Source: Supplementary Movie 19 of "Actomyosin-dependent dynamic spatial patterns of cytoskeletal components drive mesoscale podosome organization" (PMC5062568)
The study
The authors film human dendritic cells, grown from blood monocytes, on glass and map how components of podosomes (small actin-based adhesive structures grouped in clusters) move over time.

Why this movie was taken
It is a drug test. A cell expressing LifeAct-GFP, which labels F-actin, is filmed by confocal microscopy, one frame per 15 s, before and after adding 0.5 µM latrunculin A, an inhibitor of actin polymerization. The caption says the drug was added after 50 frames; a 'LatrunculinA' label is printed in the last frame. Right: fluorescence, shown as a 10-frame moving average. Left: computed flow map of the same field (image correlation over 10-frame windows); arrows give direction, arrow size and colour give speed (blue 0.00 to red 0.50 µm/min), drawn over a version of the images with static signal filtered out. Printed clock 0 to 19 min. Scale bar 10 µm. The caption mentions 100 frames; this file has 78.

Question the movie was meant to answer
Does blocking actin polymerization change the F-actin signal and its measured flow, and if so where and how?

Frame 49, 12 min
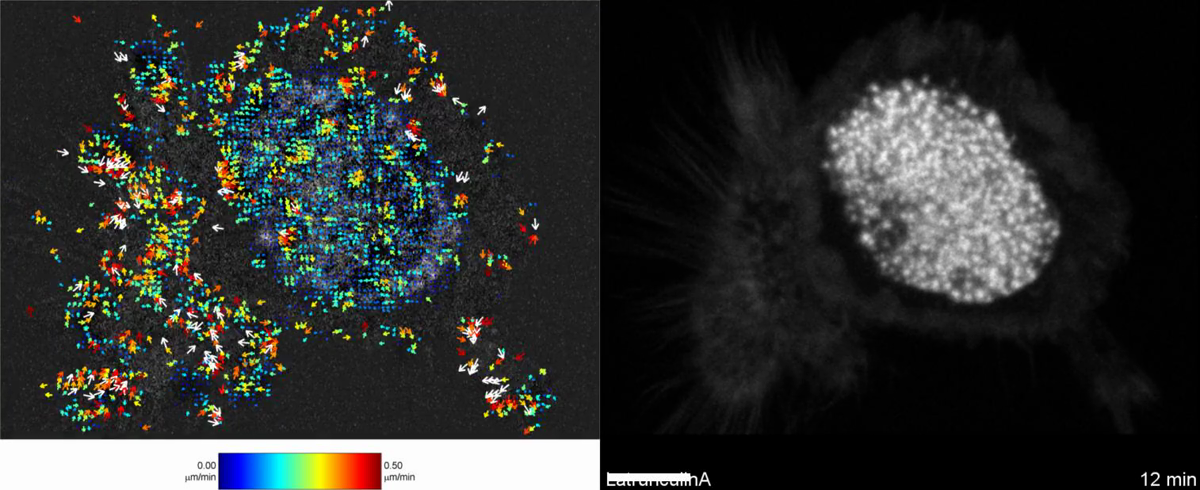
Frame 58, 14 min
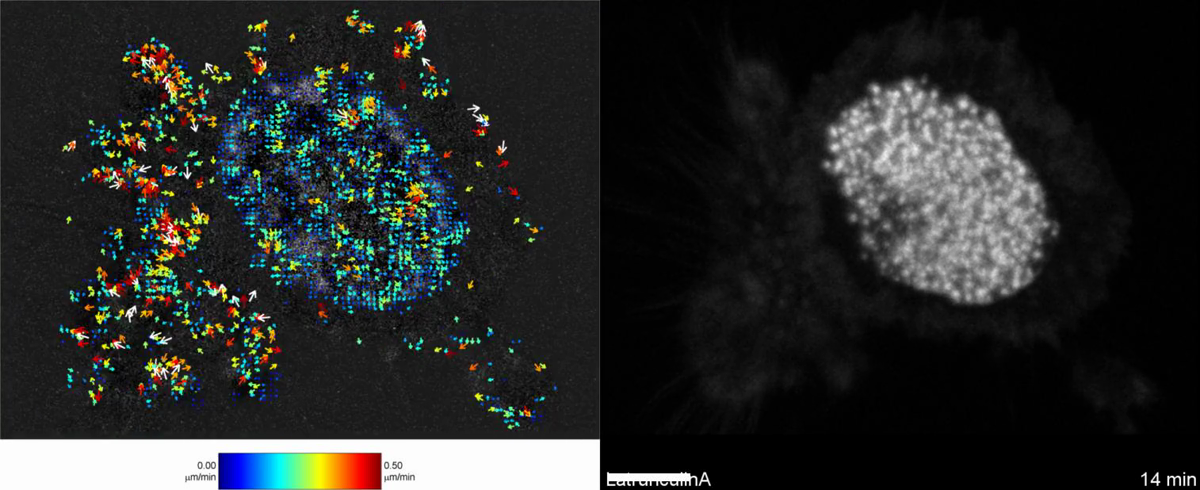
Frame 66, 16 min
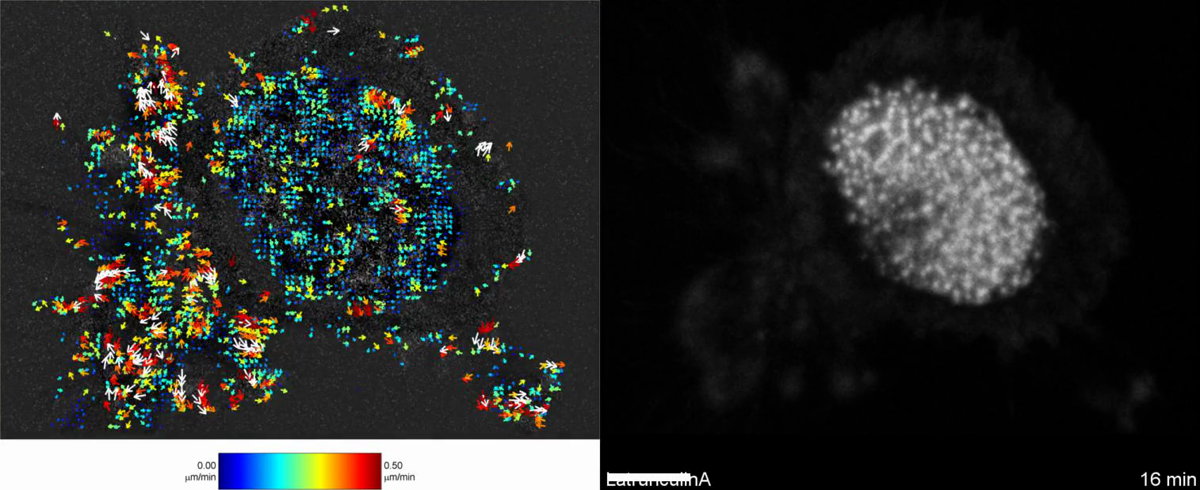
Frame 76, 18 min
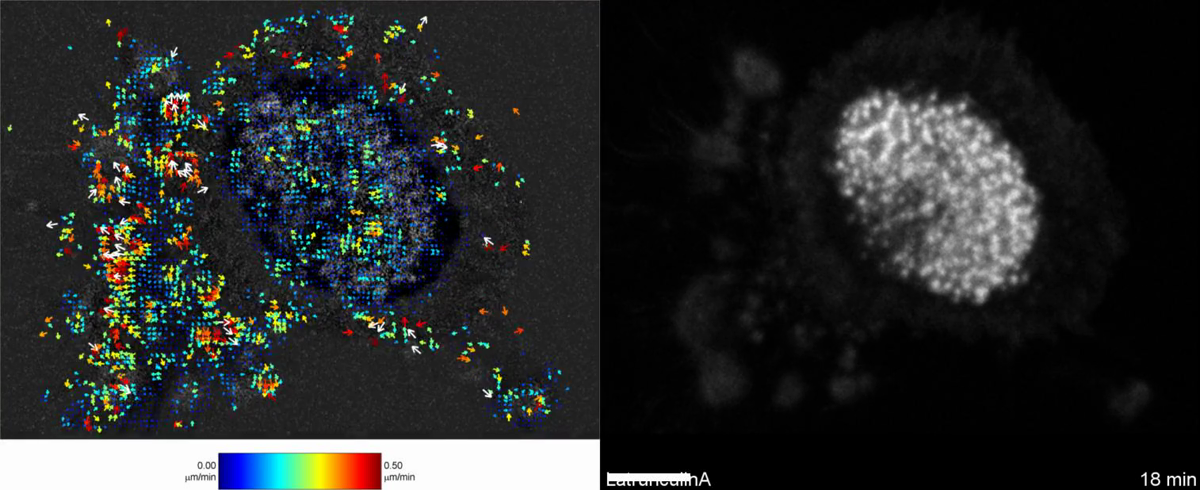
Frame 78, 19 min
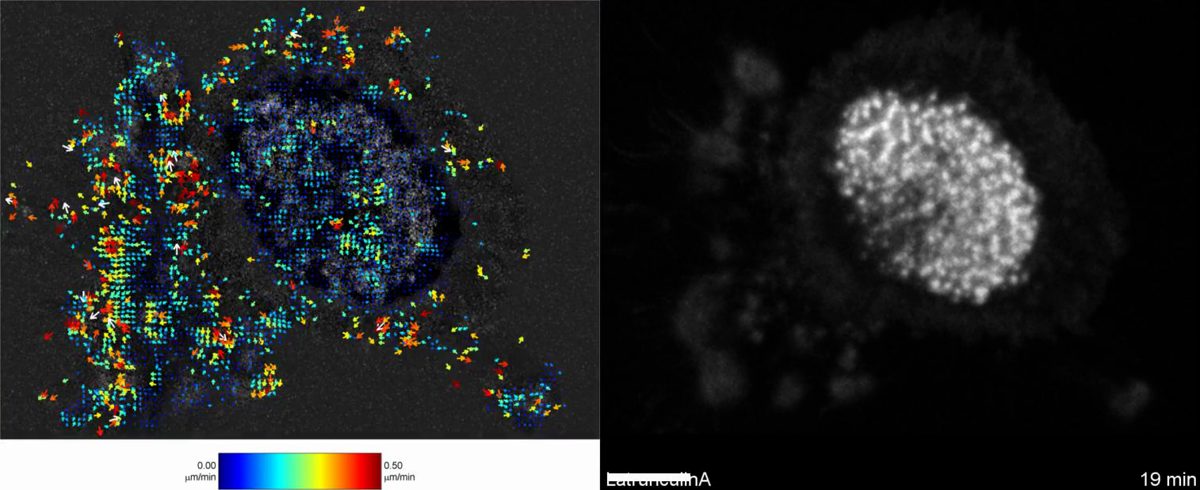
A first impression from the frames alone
Fringe motion reverses under the drug: a brief inward pull, then several compact patches that appear to move outward in diverging directions. Seen: in the first treated maps (frames 42-47) many lower-fringe arrows point toward the cell body. By frames 62-66 separate compact fast patches seem to point away from it and away from each other: those on the outer side outward, those nearest the cell's lower margin down and away. They then slow into a strip directed mostly outward by frames 73-78. Known: when the cortex weakens while myosin tension or pressure remains, membrane can bulge as blebs; latrunculin can both allow and suppress blebbing, depending on dose. Inference: diverging patches fit several small bodies inflating or relaxing better than one drift of the whole fringe. The two-phase sequence, collapse then bulging, is not explained by simple loss of polymerization. The actin is very dim here, so correlation could be misled by uneven fading.

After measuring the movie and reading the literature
Drug-treated cell edge bulges outward as fringe fades
In one immune cell given a drug that blocks actin assembly, the hairy edge fades and separate rounded lobes then move outward by about 2 micrometres in different directions, possibly as bulges of cell content, though no membrane marker was filmed.

This rests on one cell in one latrunculin movie. No membrane marker, vehicle, second latrunculin cell or unaveraged frames were available, so what moves can be described but not why.

Blocking actin assembly should make the fringe of a spread dendritic cell fade and stop. It fades, but does not stop. With brightness raised, the dim left side resolves into rounded lobes as the fibres vanish. Five of five followed lobes then move outward, about 2 um between frames 54 and 78 where edges could be measured, leftward, downward and upward. Spots just outside the old edges brighten while the nearby fringe dims, static images made to fade give almost no flow, and the podosome cluster stays still. So fading and drift do not explain it.

The picture is not uniform expansion. Of four lobes sized once discrete, two grow clearly, one slightly and one not at all. The lower lobe's bottom margin retreats and its divergence turns negative as it splits. The published arrows agree only weakly: a shift from 43-47% to about 60% outward in the lower lobe, little over the whole lower fringe, none in the bottom buds.

The reader's first phase is not shown to be a drug effect. Lower-lobe flow just after the drug equals the pre-drug mean (-0.078 and -0.076 um/min). It was near zero in the last maps before the drug, however, so a brief renewed pull remains possible. The reversal of net motion stands: -0.08 to +0.18 um/min in the lower lobe by frames 67-74.

What the lobes are is inferred. Signal gain relative to the cluster suits cytoplasm pushed into bulges where the cortex weakened. They are slow for blebs and show no bleb-like cycle. Redistribution inside an extended lamella, or local condensation of actin and probe, could look alike. Myosin and pressure are untested.

In the one cytochalasin D cell, edge actin clumps in place without outward lobes. Its outer-ring flow was already near zero before the drug and it had a different edge, so it is a weak comparison, not proof of specificity.

The paper shows this cell in Supplementary Fig. 7, lobes faintly visible, but analyses only the podosome cluster. The nearest opened paper reports blebs from local actin depolymerization; others report drug-promoted blebs and latrunculin-shrunk lamellas. What remains is an unremarked example of a known kind. A membrane dye with LifeAct in several latrunculin-treated cells, with and without blebbistatin, would decide.

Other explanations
1. Cytoplasm redistributing or rounding up inside an already extended dim lamella, so the lobe edge advances without the plasma membrane. For: fringe fibres reached beyond the lobes before the drug; one bud translates without growing. Against: nothing decisive; needs a membrane dye. Likelihood 0.27.
2. Residual F-actin or probe bound to monomers condensing locally, without bulging. For: all four measured buds brighten relative to the cluster, including one without area growth. Against: most outlines shift outward. Likelihood 0.12.
3. Fading misleading the correlation (the reader's worry). Against: simulated fading gives at most 0.09 um/min and spots outside the edges brighten. Likelihood 0.03.
4. Focus change or stage drift. Against: different directions, still cluster. Local lifting toward the focal plane is not excluded. Likelihood 0.05.
5. Drug-triggered contraction, then recoil (a claim about the earlier phase). For: flow near zero just before the drug, inward just after. Against: the inward speed equals the pre-drug mean. Likelihood 0.15.

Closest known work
Nearest: PMC3989058 (opened), bleb review: blebs can be induced by local delivery of an actin-depolymerizing drug. Same: outward bulging after cortex disruption. Differs: local delivery, other cells. What is left as new is only the setting: whole-cell latrunculin on a dendritic cell whose podosome cluster persists, with slow lobes at several sites. PMC5709380 (opened): 5 uM cytochalasin D promotes bleb nucleation in K562 cells; other drug and cell type. PMC12386929 (opened): 300 nM latrunculin B partly shrinks lamellas, higher doses shrink them completely with rounding; no outward lobes in the passages read. PMC7617726 (opened), migrasome review: swellings and tension-driven pearling on retraction fibres, 0.5-3 um; similar size, no drug. PMC10778383 (opened): no passage on latrunculin or cytochalasin. Pearling of cell extensions under latrunculin is recalled from memory and was not found by search, so it is a lead only and could remove the remaining novelty.

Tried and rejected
First arrow-head classifier: unvalidated, signs opposite to the zoomed maps; replaced by template matching checked on synthetic arrows. An intermediate version returned nothing. First edge tracker jumped between features on the middle bud and the control rays; edges re-measured with several thresholds. Bud areas before frame 64 include neighbouring lamella and fall as it fades; not used as growth. Brightness across 41/42 not compared because of the splice. Display brightness drifts upward from about frame 70 (cluster box 106 to 117); this cannot account for spots rising several-fold, but adds a little to late absolute values.

